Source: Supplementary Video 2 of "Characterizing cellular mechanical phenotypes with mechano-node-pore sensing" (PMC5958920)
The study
The authors push single cells through a microfluidic channel (PDMS on glass, 30 µm high) made of wide nodes (85 µm), pores (25 µm) and one long, narrow contraction channel. They record the electrical current across the channel to measure the size and mechanical properties of each cell.

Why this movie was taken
It is a direct optical view of the exit side of the contraction channel, to accompany the electrical recordings. One cell of the human breast cancer line MCF-7 is filmed; no drug treatment or fluorescent label is mentioned. The image is greyscale, in a single panel: the 12 µm-wide contraction channel is on the left, a node is the wide chamber right of centre, and a pore continues to the right. Flow is driven by a steady inlet pressure of about 21 kPa. Recorded at 1000 frames per second, so about 1 ms per frame if no frames were dropped; 43 frames. No clock or scale bar is shown.

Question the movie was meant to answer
What do the shape and size of a cell look like before, during and after it leaves the contraction channel?

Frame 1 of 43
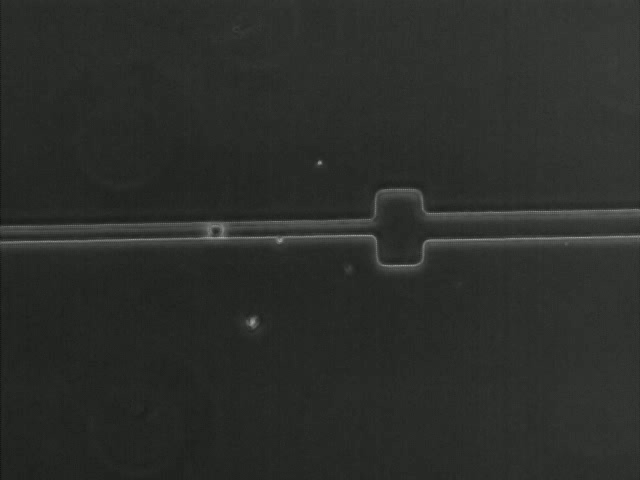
A single MCF-7 cell is being held in a squeezed shape by the walls of the contraction channel, still well upstream of the node where it will be released. MCF-7 is an epithelial breast cancer line. In suspension its cells round up, typically to about 15-20 µm, under tension from the actomyosin cortex beneath the membrane. A 12 µm gap is narrower than that, so the cell must flatten against both side walls, while the 30 µm height leaves room to spread vertically and along the channel. Cortex, keratin filaments, viscous cytoplasm and the stiffer nucleus all resist this deformation, while the inlet pressure pushes the cell against wall friction.

In this unlabelled view, the cell's refractile edges stand out at its front and rear, and its body spans the channel, which fits lateral confinement. Its length, roughly 20 µm judged against the 85 µm node, suggests only modest elongation, although its vertical extent cannot be seen. The node and pore hold no cell yet.

The experiment will test how much of the imposed shape persists once the walls no longer press on the cell. An elastic cortex should recoil quickly; viscous flow and cytoskeletal rearrangement would delay rounding. One frame cannot yet show speed or recovery.

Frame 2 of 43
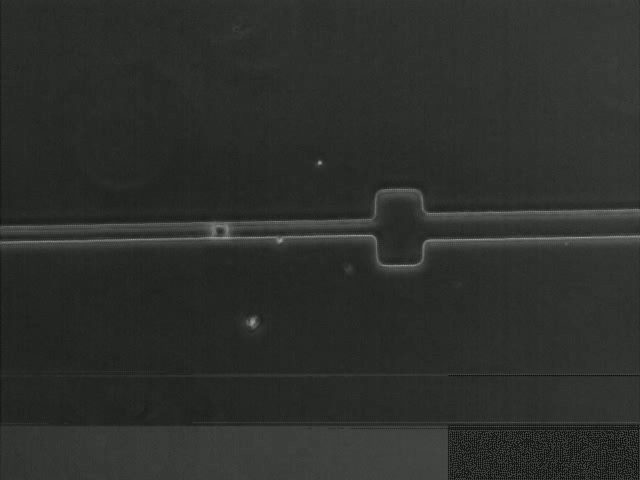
The MCF-7 cell is sliding along the contraction channel toward the node as a compact, still-squeezed body. It advances roughly 5 µm in this interval, judged against the 85 µm node width, or about 5 mm/s if the frames are 1 ms apart. The inlet pressure evidently overcomes the drag from the side walls. That drag probably comes from a thin sheared fluid film or direct membrane contact, set by how hard the compressed cortex and interior push outward; this view cannot separate the two.

The cell's refractile ends move forward together, with no resolvable change in length or outline. The cell is therefore being carried without measurably stretching further, as expected if most of its deformation happened on entering the constriction upstream, out of view. One millisecond is also very short for active actomyosin remodelling, so passive mechanics probably dominate here. The cell remains far from the exit, and recovery has not begun.

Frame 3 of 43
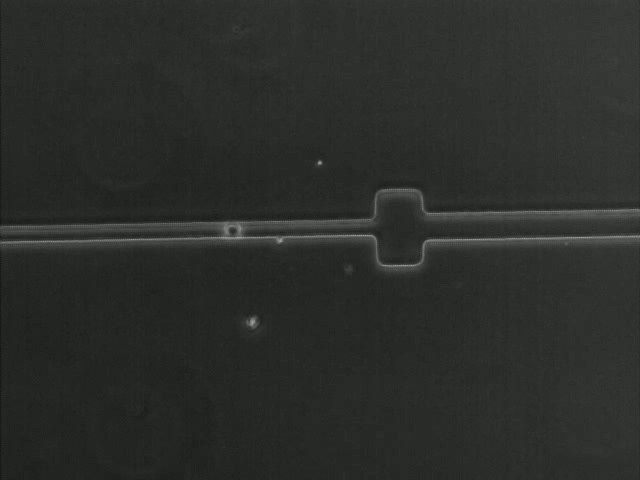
The MCF-7 cell keeps sliding toward the node while both side walls still squeeze it. It moves about 14 µm, or 14 mm/s at 1 ms per frame, three times the step noted earlier. In a straight channel under steady pressure, a real change of that size would suggest that wall drag has fallen. Uneven frame timing, with frames dropped between the two pictures, is at least as likely, so neither step can yet be taken as the cell's steady speed.

The cell's length stays near 20 µm and it still bridges the channel, with its dark centre and bright rim unchanged. The confinement has not changed either, so there is no sign of recovery. The cortex and interior are probably near mechanical balance with the walls, so the cell travels without measurable further elongation. It has about 155 µm to go before release.

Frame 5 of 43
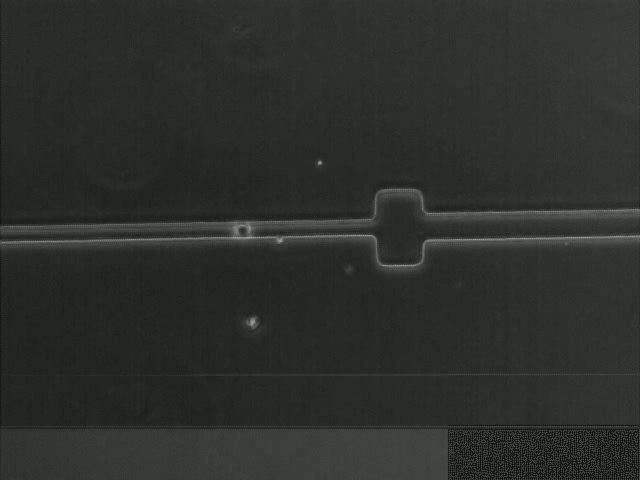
The MCF-7 cell takes two nearly equal steps along the constriction, which suggests that the pressure pushing it and the drag from the walls are in balance. It covers about 11 µm in steps of 5-6 µm, or roughly 5.5 mm/s at 1 ms per frame. These match the first step of the movie, so the 14 µm jump between them now looks like the outlier, more likely skipped frames than a sudden loss of friction.

The cell still spans the channel and stays about 20 µm long, so the squeezed cortex, cytoplasm and nucleus show no measurable further elongation. Steady speed at constant length suggests that the outward push of the cell on the walls is not changing much, although slow internal relaxation could go undetected over 2 ms. At this pace, the cell should reach the node in about 25 ms.

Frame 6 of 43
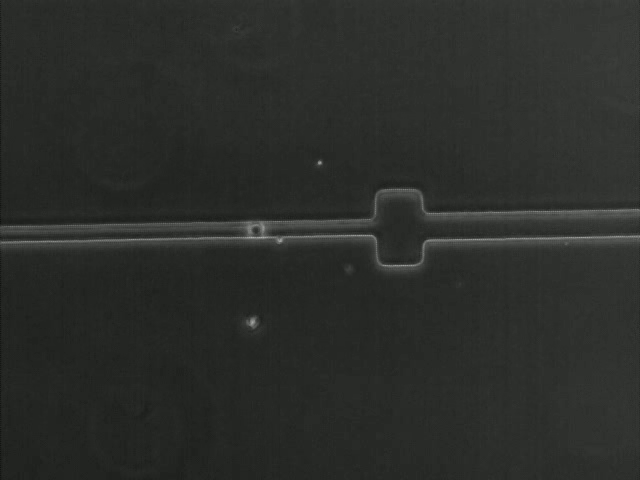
The MCF-7 cell is still being driven through the constriction under full sidewall confinement, now about 130 µm from the node, and its squeezed shape is holding. It advances roughly 15 µm, against the 5-6 µm steps just before, yet its length stays near 19 µm and its dark centre within a refractile rim looks the same. A second large step means the first was no isolated outlier; the average since the first frame is nearer 9 mm/s on the nominal clock.

A real threefold acceleration, through stick-slip friction or a better lubricating film, remains possible. However, both large steps are close to three of the short ones, and the confinement and outline do not change, so skipped frames are more likely. In that case the cell has been moving at roughly 5 mm/s all along. At the nominal average pace, release is about 13 ms away. The constant length still argues that the cortex and interior are not measurably creeping longer along the channel, and recovery has not started.

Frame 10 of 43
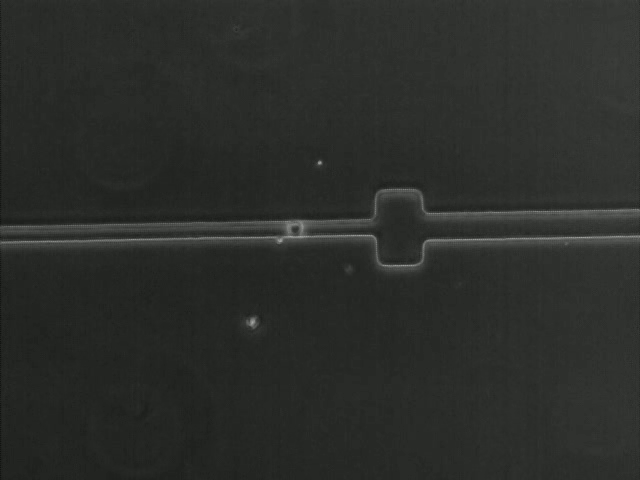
The MCF-7 cell is still in transit, fully squeezed by the side walls and carried at an effectively constant pace. It advances about 43 µm over four frames, near 10-11 mm/s at the nominal 1 ms per frame. Its steps alternate at about 6, 16, 5 and 16 µm, too regular for erratic sticking of membrane to wall. Uneven frame timing is the likely cause, so the stick-slip idea I left open now looks unlikely. The cell also passes a fixed speck at the wall without snagging: the short step there matches one taken before it arrived.

The cell's length stays near 18 µm and it still bridges the channel, with no trend in its outline. Pressure and wall drag are therefore probably balanced, while the cortex, cytoplasm and nucleus bear a roughly constant strain. Slow stress relaxation inside could occur without changing this shape. Its front is about 80 µm from the node, roughly 8 ms away; no recovery has begun.

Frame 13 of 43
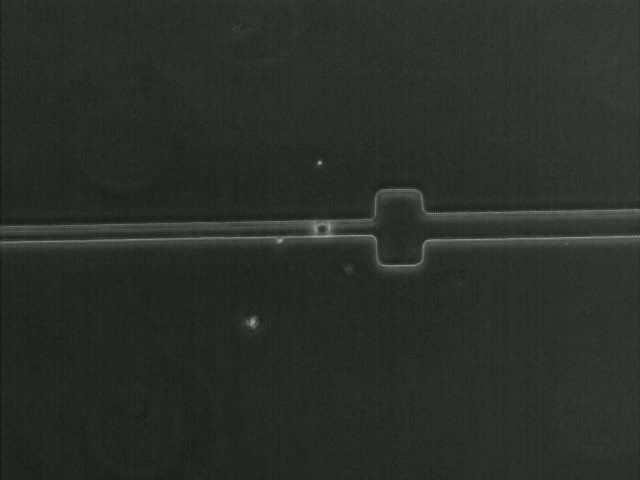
The MCF-7 cell is still gliding through the constriction as a steadily loaded, squeezed body, and nothing suggests that its grip on the walls is changing as the exit nears. It advances about 30 µm over three frames, again near 10 mm/s, and the short-long-short steps (about 6, 18 and 5 µm) continue the earlier alternation, which strengthens the case for uneven frame timing over stick-slip.

Its length stays near 18-19 µm and it still spans the channel; the slightly wider dark centre is within frame-to-frame variation. The cortex and interior have probably reached a nearly constant strain. In mechano-NPS generally, time spent in this channel is used as a readout of deformability, because a stiffer cell of the same size should press harder on the walls and travel more slowly. One cell gives no comparison here. Its front is about 50 µm from the node, roughly 5 ms away, so recovery has yet to begin.

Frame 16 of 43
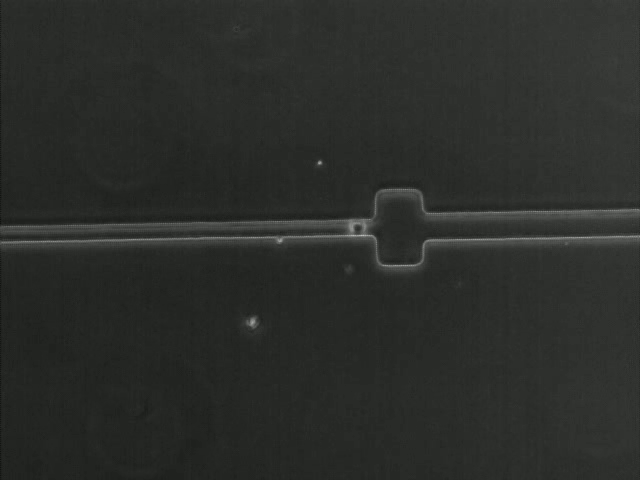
The MCF-7 cell is still squeezed by the side walls but has nearly reached the mouth of the contraction channel, its front now about 10 µm from the node. It travels roughly 39 µm in three frames. The apparent rise to 13 mm/s comes from catching two long steps and one short one (about 16, 5 and 17 µm), so I see no real acceleration toward the exit.

The cell's length stays near 18-19 µm and its refractile rim still meets both walls, so it has neither bulged forward nor begun to round. That fits a shape imposed by local wall contact, which should persist until the front passes the corners. In other cells cortical actin turns over in seconds or longer, so the few milliseconds seen here are probably too short to rebuild the cortex. Any strain relaxed during the unseen upstream transit is unknown. At this pace, release should begin within one or two frames.

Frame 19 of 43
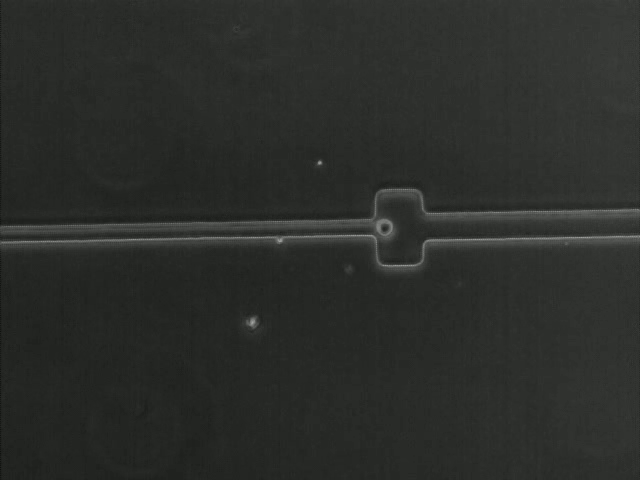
The MCF-7 cell has left the contraction channel and regained a round outline almost as soon as the side walls stopped pressing on it. Its front was just short of the mouth one frame after the last note, still confined. In the next frame most of the cell is in the node and already nearly circular, about 18-19 µm across, although its rear still lies between the corners, and it keeps that shape one frame later. Rounding thus took no more than a few milliseconds, allowing for uneven frame timing. Cortical actin typically turns over in tens of seconds (PMC6080608), so this is too fast for cortical rebuilding. It fits passive elastic recoil of the actomyosin cortex and interior, although flow slowing into the wider node could also push the cell broader.

While widening sideways, the cell shortened along the channel by only about 1 µm, roughly 5%. That is too little to supply the added width, so the cell was probably stretched mainly vertically during confinement, in the dimension this view cannot show, and has now pulled back there too. Slower residual recovery, below this resolution, remains possible.

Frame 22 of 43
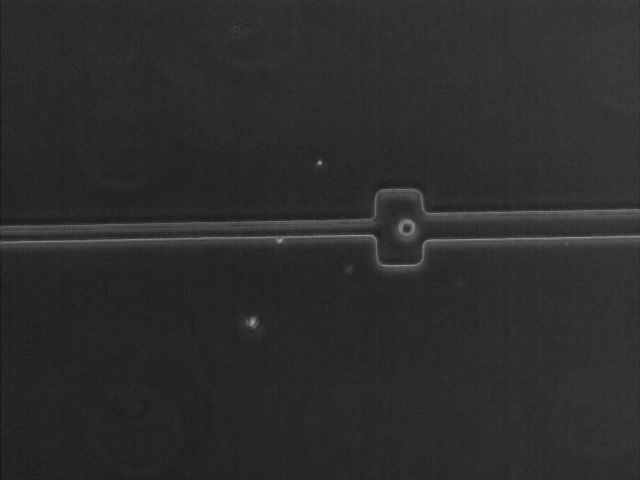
The freed MCF-7 cell is now carried by fluid rather than dragged along walls, and it keeps its round shape as it crosses the node. It travels about 25 µm in three frames in long, short and long steps (roughly 12, 3 and 9 µm). The same timing pattern gave about 39 µm near the channel exit, so the cell has genuinely slowed, by roughly a third over the interval and by nearly half around mid-node. The stream should spread and slow in the wider chamber; loss of wall drag would by itself favour a faster cell.

The cell stays about 19 µm across in both visible directions, with no measurable residual elongation. It is now past mid-node, where flow should begin converging toward the pore, yet it remains circular. This weakens the idea that decelerating flow alone broadened it, and favours passive recoil driven by cortical tension and internal elasticity. Any slower recovery is below this resolution or hidden in the vertical dimension. Its front is about 8 µm from the pore.

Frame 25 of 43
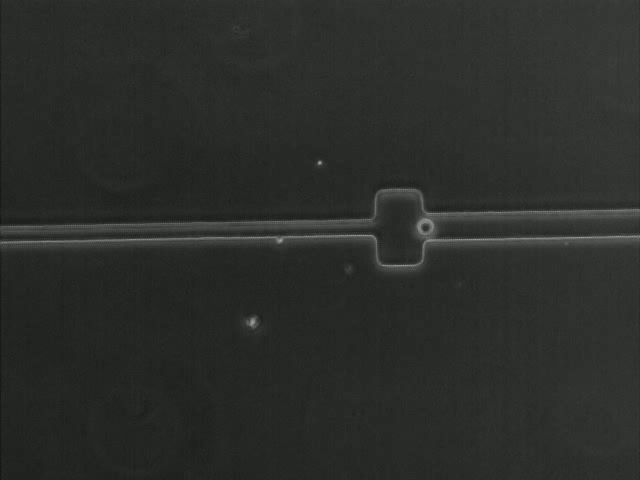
The MCF-7 cell is entering the pore without being squeezed again, and it holds its rounded shape as the stream narrows around it. It moves about 20 µm in three frames, bringing its centre to the pore mouth. Comparing like steps corrects for the uneven timing: the long steps go from about 12 to 9 and back to 12 µm, and the short ones from about 3 µm in mid-node to 5 µm here. The cell was therefore slowest around mid-node and is now speeding up, as expected of a cell carried by converging flow.

It stays circular, near 19 µm across, with fluid visible between it and both pore walls. Converging flow should pull it longer, yet no stretch is resolved, so cortical tension and internal elasticity probably outweigh these hydrodynamic stresses. This further weakens the idea that slowing flow broadened the cell at release. Vertical recovery and small residual strains remain unseen.

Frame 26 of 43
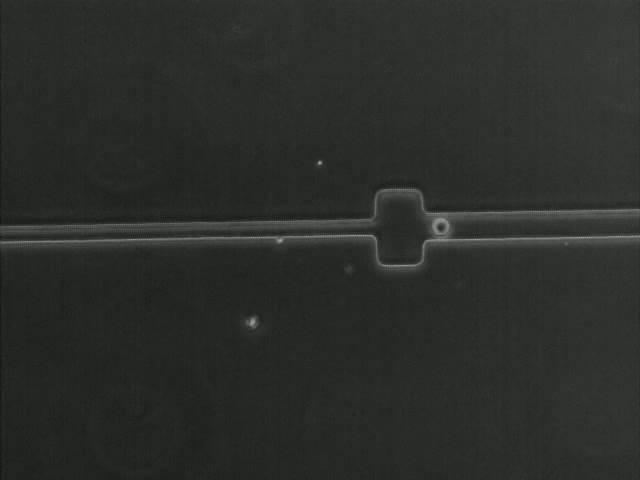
The MCF-7 cell is now wholly inside the pore and has picked up speed, while staying round and free of the walls. It moves about 17 µm, compared with 9-12 µm for the long steps of the uneven timing in the node. This supports a cell carried by converging flow, and nearly matches its long steps in the contraction channel, although the pore is twice as wide. A freely suspended cell near the pore's midline probably rides the fastest fluid, whereas the squeezed cell was held back by its walls; removal of the cell from the constriction may also have raised the flow slightly.

The cell remains circular, about 19 µm across, with a fluid gap of a few micrometres on each side. Its cortex and interior therefore withstand the pore entry without resolvable stretching, as suggested earlier. The recovered shape has survived renewed acceleration, though vertical shape and small residual strains remain unseen.

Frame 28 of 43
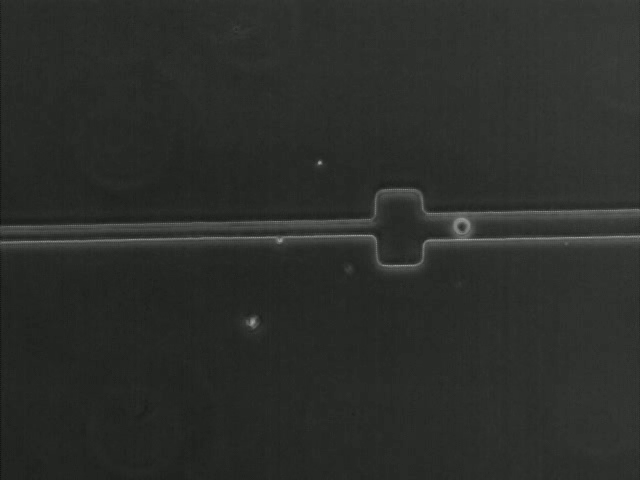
The MCF-7 cell has stopped accelerating and now travels down the pore at a steady pace, carried near the midline of a stream whose width no longer changes. It advances about 23 µm in two steps, roughly 6 then 17 µm. The long step equals the one that brought it into the pore, so the speed-up ended near the entrance, as expected once converging flow gives way to a straight channel.

The average pace, about 11-12 mm/s, still matches that in the constriction, although the same flow should run roughly twice as fast there. The squeezed cell therefore probably lagged the fluid, held by wall drag while liquid slipped past above and below it; a rise in total flow after its exit could also contribute.

The cell stays circular, about 19 µm across. Shear in the narrow side gaps does not resolvably deform it, so its cortex and interior remain stiff enough to hold the recovered shape.

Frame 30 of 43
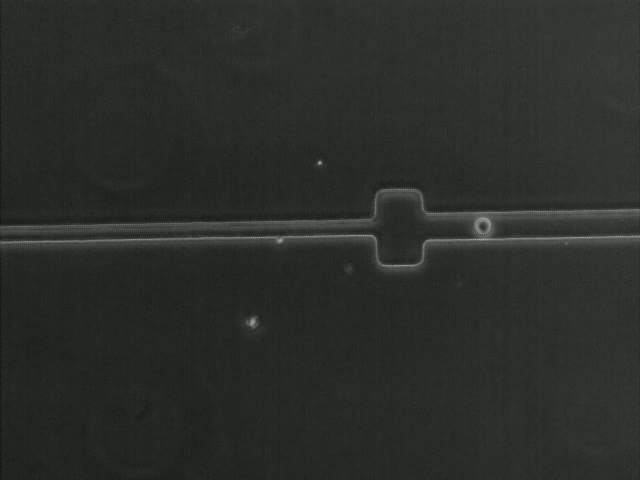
The MCF-7 cell is simply being carried down the pore, and its recovered shape is holding under steady flow. It advances about 23 µm in the same short and long steps as before (roughly 6 then 17 µm), so its average pace of 11-12 mm/s has not changed. It also stays near the midline, where shear from the two side walls is nearly balanced and should exert little net stretch or sideways push.

The cell remains circular, about 19 µm across, roughly 12 ms after release at the nominal frame rate. With no resolvable creep after the first few milliseconds, the visible recovery looks like one fast, largely elastic recoil of the cortex and interior, without a large slow viscous phase. In mechano-NPS, recovery is read from current pulses in later node-pore segments. This cell would probably register as recovering quickly, although that signal also depends on the vertical shape, which is hidden here.

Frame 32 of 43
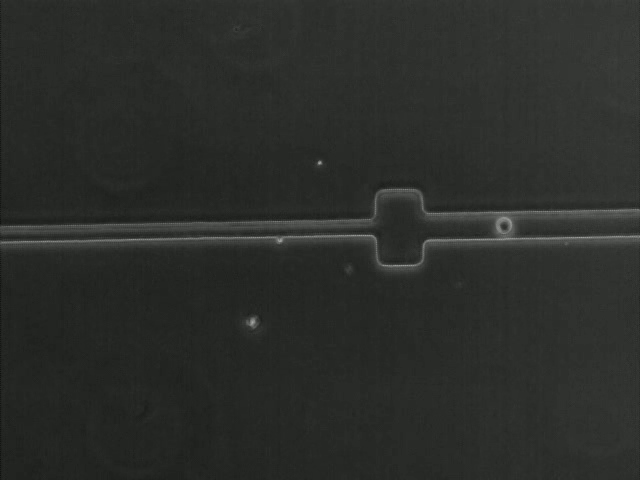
The MCF-7 cell shows no new mechanical response: it is still carried along the pore midline with its recovered round shape. It advances about 23 µm, again in steps of roughly 6 and 17 µm, so its average pace stays at 11-12 mm/s. Slight outline differences are no larger than frame-to-frame variation, which leaves no sign of delayed recoil or shear stretching about 14 ms after release on the nominal clock.

The steady outline allows a rough check on the hidden dimension. If cell volume was conserved, an ellipsoid 12 µm wide and 19-20 µm long in the channel would have needed to be about 26-29 µm tall to become an 18-19 µm sphere, nearly filling the 30 µm height. Other mechano-NPS work simply treats the squeezed cell as an oblate spheroid, stretched equally along the channel and vertically (PMC13174242). The refractile rim probably makes the cell look larger than it is, so I would soften my earlier account: vertical stretching is likely, but its size, and therefore the amount of recoil, is uncertain.

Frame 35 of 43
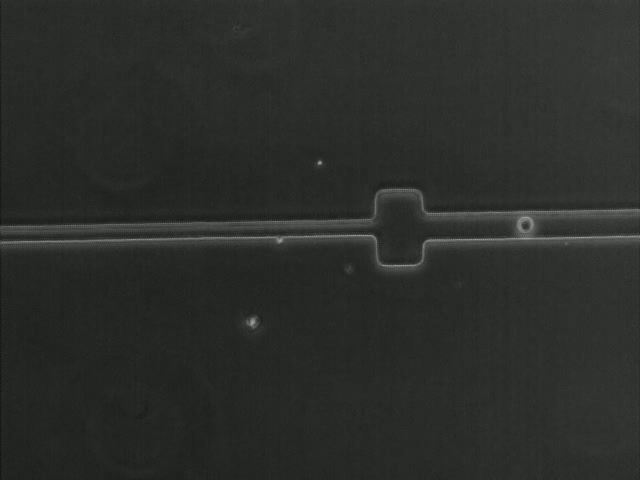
The MCF-7 cell shows no new mechanical response: it still rides the pore midline as a round body about 18-19 µm across, with fluid on both sides. No delayed recoil or shear stretching is resolved, so the cortex and interior are probably at or close to their relaxed shape.

The cell advances about 24 µm, in steps of roughly 6, 12 and 6 µm. The short steps are unchanged while the long one has dropped from about 17 µm, so a brief slowing confined to that step is unlikely. Long steps have been close to three times the short ones in the constriction, node and pore, and this one is twice, which points to skipped frames. If a short step is one true 1 ms interval, the cell moves at about 6 mm/s, and my earlier 10-12 mm/s averages, and the times based on frame count, are off by about twofold. Rounding would still fit within a few milliseconds, and the cell has then held its shape for perhaps 30 ms since release.

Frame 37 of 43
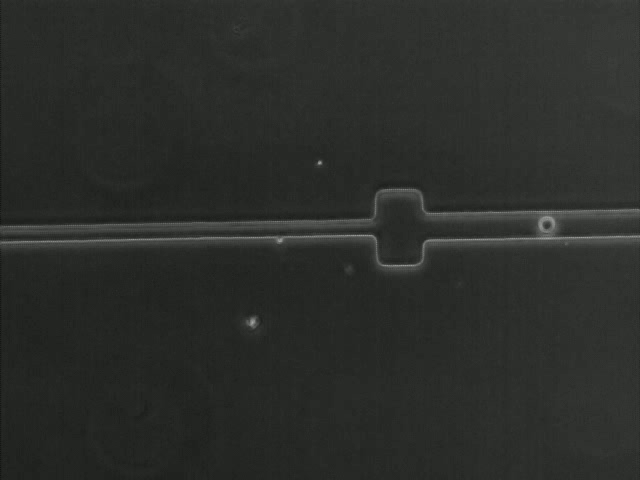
The MCF-7 cell shows no new mechanical response: it is still carried along the pore midline as a round body about 19 µm across, with fluid between it and both side walls. Shear along its two sides remains nearly balanced, and the cortex and interior hold the recovered shape without resolvable stretch, shrinkage or delayed recoil.

The cell advances about 24 µm, in steps of roughly 18 and then 6 µm. The long step is back to three times the short one, after the single double-length step in the last interval. Steps that fall near whole multiples of 6 µm are what a cell moving steadily at about 6 mm/s would give if frames were skipped, so this strengthens that reading over any real pulsing of flow or drag. It remains an inference, because the movie carries no clock, and the vertical shape is still hidden.

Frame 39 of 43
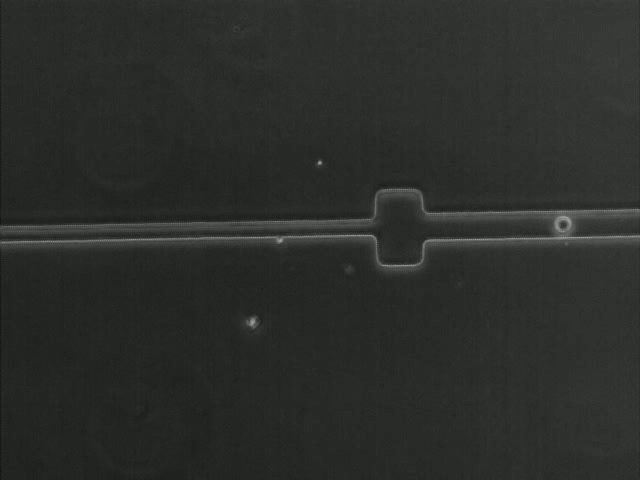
The MCF-7 cell shows no new mechanical response: it is still carried along the pore midline as a round body about 19 µm across, with fluid between it and both side walls. A rough estimate suggests why it stays round. At 6 mm/s, with side gaps of about 3 µm and a water-like medium, the fluid would shear the membrane with only a few pascals. In other work, suspended epithelial cancer cells typically have stiffnesses of hundreds of pascals or more, so the cortex and interior should deform by at most a percent or two, too little to resolve here. The contraction walls, by contrast, imposed a large strain directly.

The cell advances about 18 µm, in steps of roughly 12 and 6 µm. This second double-length step again fits steady carriage at about 6 mm/s with skipped frames, so I still see no real change in flow or drag.

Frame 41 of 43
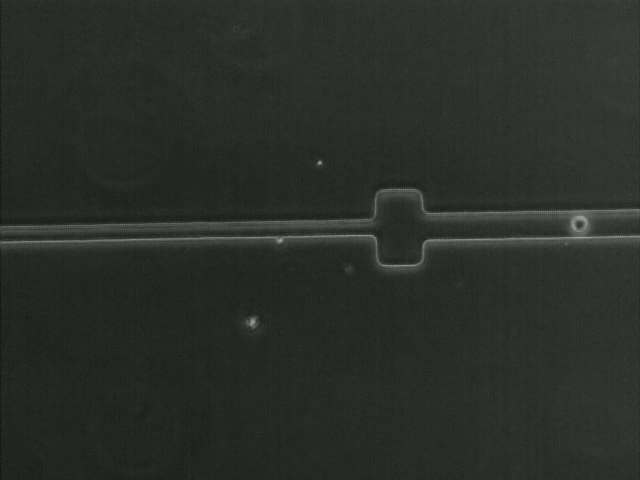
The MCF-7 cell shows no new mechanical response: it is still carried down the pore as a round body about 19 µm across, with fluid on both sides and no resolvable stretch, shrinkage or late recoil. It moves about 18 µm in steps of roughly 12 and 6 µm, repeating the previous interval. This again fits steady carriage at about 6 mm/s with skipped frames.

The cell has also stayed on the midline throughout the pore. It probably inherited that position from the contraction channel, where both walls pressed on it and centred it before release. At this speed and channel size, fluid inertia is weak and the cell barely deforms, so forces that could move it sideways should be small over this short distance. Staying central keeps the shear on its two sides balanced, which helps explain why nothing visible disturbs the recovered shape.

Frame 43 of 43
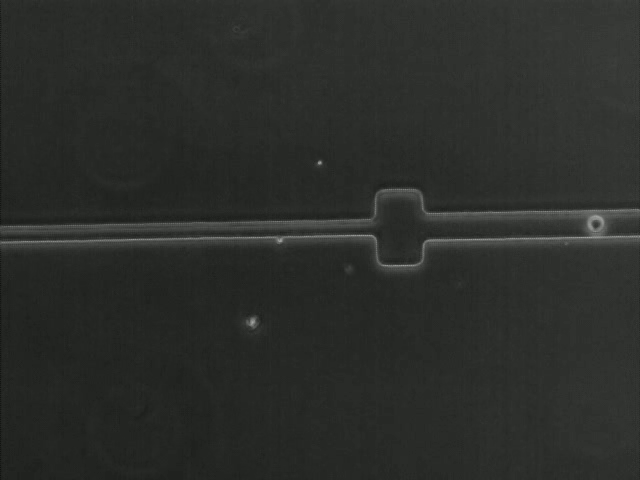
The MCF-7 cell ends the movie with no new mechanical response, still carried near the pore midline as a round body about 19 µm across. It moves about 18 µm, in steps of roughly 12 and 6 µm, which again fits steady carriage at about 6 mm/s with skipped frames. On that inferred clock it has held its shape for roughly 45 ms since release.

Over the whole movie, the cell spans the contraction channel at about 19-20 µm long, widens to a circle within a few milliseconds of release while shortening by only about 1 µm, and then shows no resolvable creep. The quick rounding is best explained by passive, mostly elastic recoil of the cortex and interior, too fast for actin rebuilding. Its visible size shows no lasting change after exit, but its size before the constriction was never seen. Vertical shape and small residual strains stay hidden, and one cell cannot give a stiffness.

